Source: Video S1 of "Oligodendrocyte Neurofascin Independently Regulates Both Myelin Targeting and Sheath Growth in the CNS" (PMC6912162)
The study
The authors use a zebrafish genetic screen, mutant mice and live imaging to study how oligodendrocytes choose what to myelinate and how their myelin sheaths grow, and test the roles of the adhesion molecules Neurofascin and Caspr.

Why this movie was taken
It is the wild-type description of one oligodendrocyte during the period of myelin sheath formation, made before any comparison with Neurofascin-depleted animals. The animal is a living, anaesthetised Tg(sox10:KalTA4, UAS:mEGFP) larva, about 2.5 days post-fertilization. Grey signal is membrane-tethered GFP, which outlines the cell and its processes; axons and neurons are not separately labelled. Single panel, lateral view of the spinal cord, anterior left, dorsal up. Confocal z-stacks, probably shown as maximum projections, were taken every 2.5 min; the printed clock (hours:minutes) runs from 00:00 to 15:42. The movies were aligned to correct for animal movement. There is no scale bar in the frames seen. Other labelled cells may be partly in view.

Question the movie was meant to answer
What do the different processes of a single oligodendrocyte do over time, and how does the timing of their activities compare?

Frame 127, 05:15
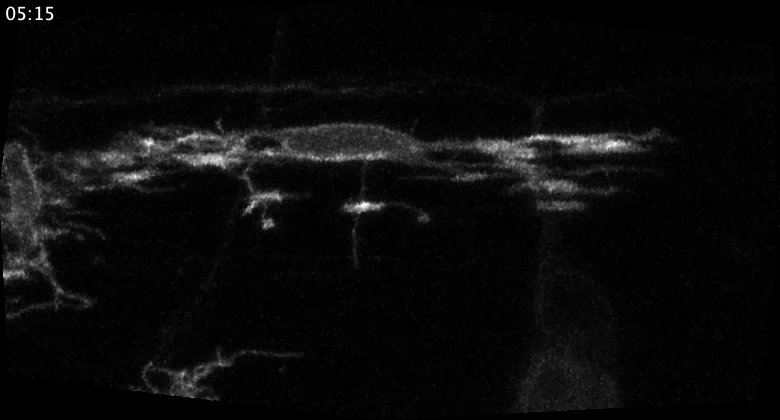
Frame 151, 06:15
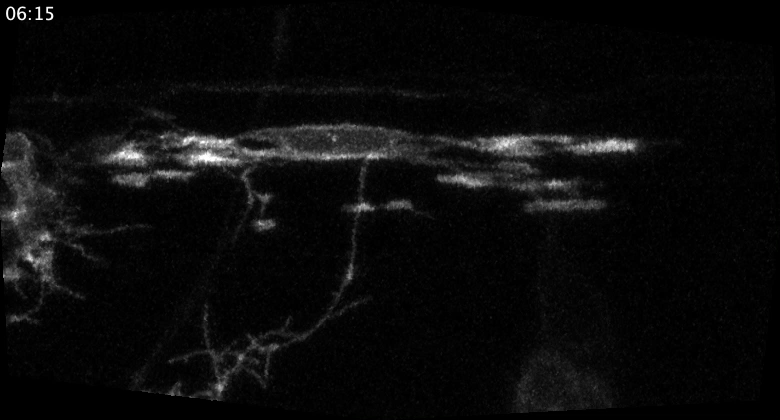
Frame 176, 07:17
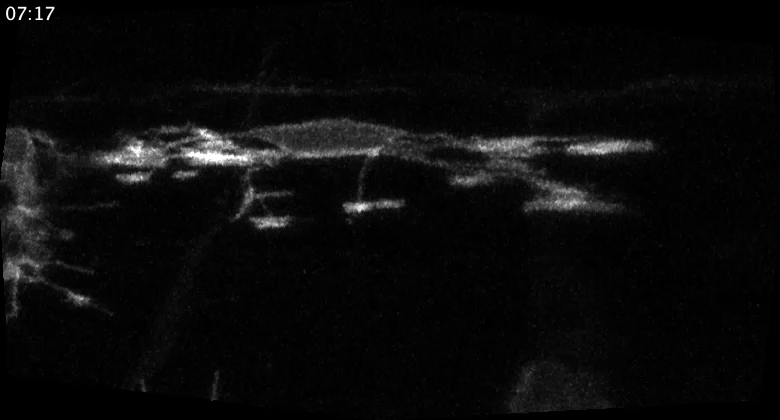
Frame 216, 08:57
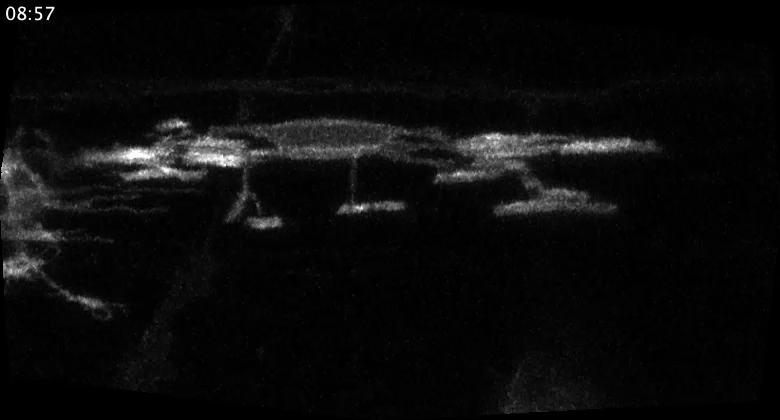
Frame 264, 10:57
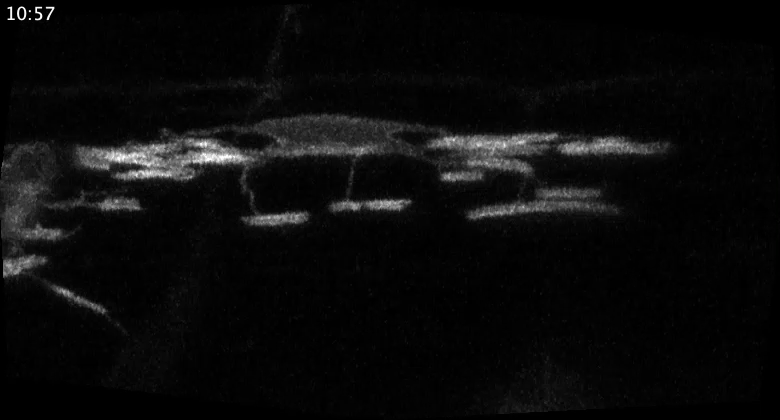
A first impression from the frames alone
A stalled segment resumes growth as a thick sister branch on the same twig is lost. Seen: an oblique, curved branch thickens by about 06:35, stays for about four hours while its sister segment barely grows, thins, and is gone by about 10:37. The segment lengthens about 1.6 times between 09:00 and 10:57, mostly before 10:30, overlapping the branch's decline. Inference: sister branches may compete for membrane, cytoskeleton or transport at a shared stalk, so pruning releases growth. This is more specific than every process having its own schedule. It is one coincidence, and the order of events is not clean.

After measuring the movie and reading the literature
Myelin segment regrows as its sister branch withdraws
On one arm of one myelin-making cell, a stalled sheath began growing again at about the time a sister branch withdrew from a neighbouring cell body; this happened once, cause was not tested, and the sheath also sped up and paused at times that do not match.

The needed tests cannot be run here: no branch was removed experimentally, membrane was not followed, and one twig cannot give a lag. What can be judged is whether timing supports release.

The event is real, once. On one ventral twig of this wild-type oligodendrocyte, a branch swells into an oblique blade by 6:37, shrinks from about 9:10 and is gone by about 10:40. The axon-aligned segment on the same stalk stays at 30-38 px from 7:27 to 8:42, then reaches 57 px by 10:22. Imaging faults do not explain it.

The paper names both structures: the blade as engagement with, then retraction from, a cell body; the segment as slow sheath growth. So the branch was probably correcting a targeting error, a behaviour already described (PMC5912901). The stall and restart are not plotted in the parts I read.

Timing does not favour release. Once the blade was gone, growth fell from 1.9 to 0.8 um/h and nearly paused near frame 290, then ran at 2.2-2.6 um/h hours later. The hour of fastest branch loss gave 0.64 um/h, and over nine hours rate did not follow branch size or its change, though nine points are few. The segment also grew while the blade formed; but another sister segment was then being lost, so that episode can be read either way.

Other sister pairs are few: three measured in two cells. On the middle twig one piece shrank from 37 to 14 px while the other gained 4 px, slow growth rather than a burst. In the control movie mmc3, one sheath grew from about 35 to 85 px as its neighbour fell from 54 to 29, but growth had begun before most of the shrinkage. That pair keeps competition open without supporting its order.

Measurements against my reading: the restart lies within about 30 minutes of the branch's decline; branch brightness fell near frame 201, before regrowth; the mmc3 pair is reciprocal; the right middle piece did grow a little. Segment and branch hinges (frames 212 and 221) have touching ranges, so order is unresolved. A distant sheath sped up at a similar time, but drift weakens that comparison.

Best reading, about 70%: intermittent local growth coinciding with a sister's withdrawal. Published ablation of axons, which did not redirect myelin to others, agrees at population level (PMC7523326). Competition remains possible, about 12%. Nothing is claimed beyond this twig.

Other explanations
A. Sister competition, pruning releases growth (about 12%). For: timing in 1 twig; in mmc3 the lower sheath goes 33-36 px (f22-32) to 85 (f77) while the upper goes 54 to 29. Against: in mmc3 the lower is already growing at f37 (43 px) while the upper is still 50, and the upper falls mainly after f52; though the upper's long tip was lost at f28-32, so order there is also debatable. Also the points above. In mmc4, a Neurofascin-depleted cell, an arching branch thickens while the sheath at its foot lengthens (by eye).
B. Cell-wide change near 9 h (about 10%). For: the right lower sheath's near edge speeds up, hinge f222 (217-226), with no branch loss noticed there. Against: left isolated sheath flat from f250; that sheath's two edges partly move together, as drift would cause.
C. Mechanical swing of the stalk altering apparent length (about 5%). Against: the far end moves and growth continues.
D. Imaging artefact (about 3%). Against: visible by eye, relative thresholds, brightness step later.

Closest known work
Nearest: PMC6912162 (source; opened): same cell, same retraction from a cell body and same slowly growing sheath, read as independent local activities. Left as new: only the time course (stall, restart, later bursts) of this one sheath beside the retraction.
PMC7523326 (opened in passages): zebrafish sheaths stall, retract or grow by axon subtype; ablating some axons did not make oligodendrocytes put surplus myelin on others. Population level, not same-twig.
PMC5912901 (opened in passages): cell bodies wrapped when myelin supply exceeds demand, usually transiently, alongside normal sheaths; no sister-growth test in the passages.
PMC10198724 (opened in passages): repeated ensheathment and loss; keyword search found no sister-growth coupling.
PMC9644283 (review, opened in passages): none seen.
Czopka 2013 and Auer 2018, cited by the source, not opened.

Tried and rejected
Artefact explanations (repeated frames, brightness step, thresholds, two length methods) do not remove the event. First mmc3 upper-sheath trace locked onto the main bundle and was discarded; redone on a narrower band and checked on overlays. mmc3 lower lengths near frames 41-50 discarded: another cell overlaps. First middle-twig lengths were clipped at x=355; redone with the gap tracked, where f244 and f340-352 failed on the overlays or numbers, so the window rates for f212-250 and f304-376 from that trace are not used. My earlier statement that the right middle piece did not lengthen was too strong: it grew slowly.

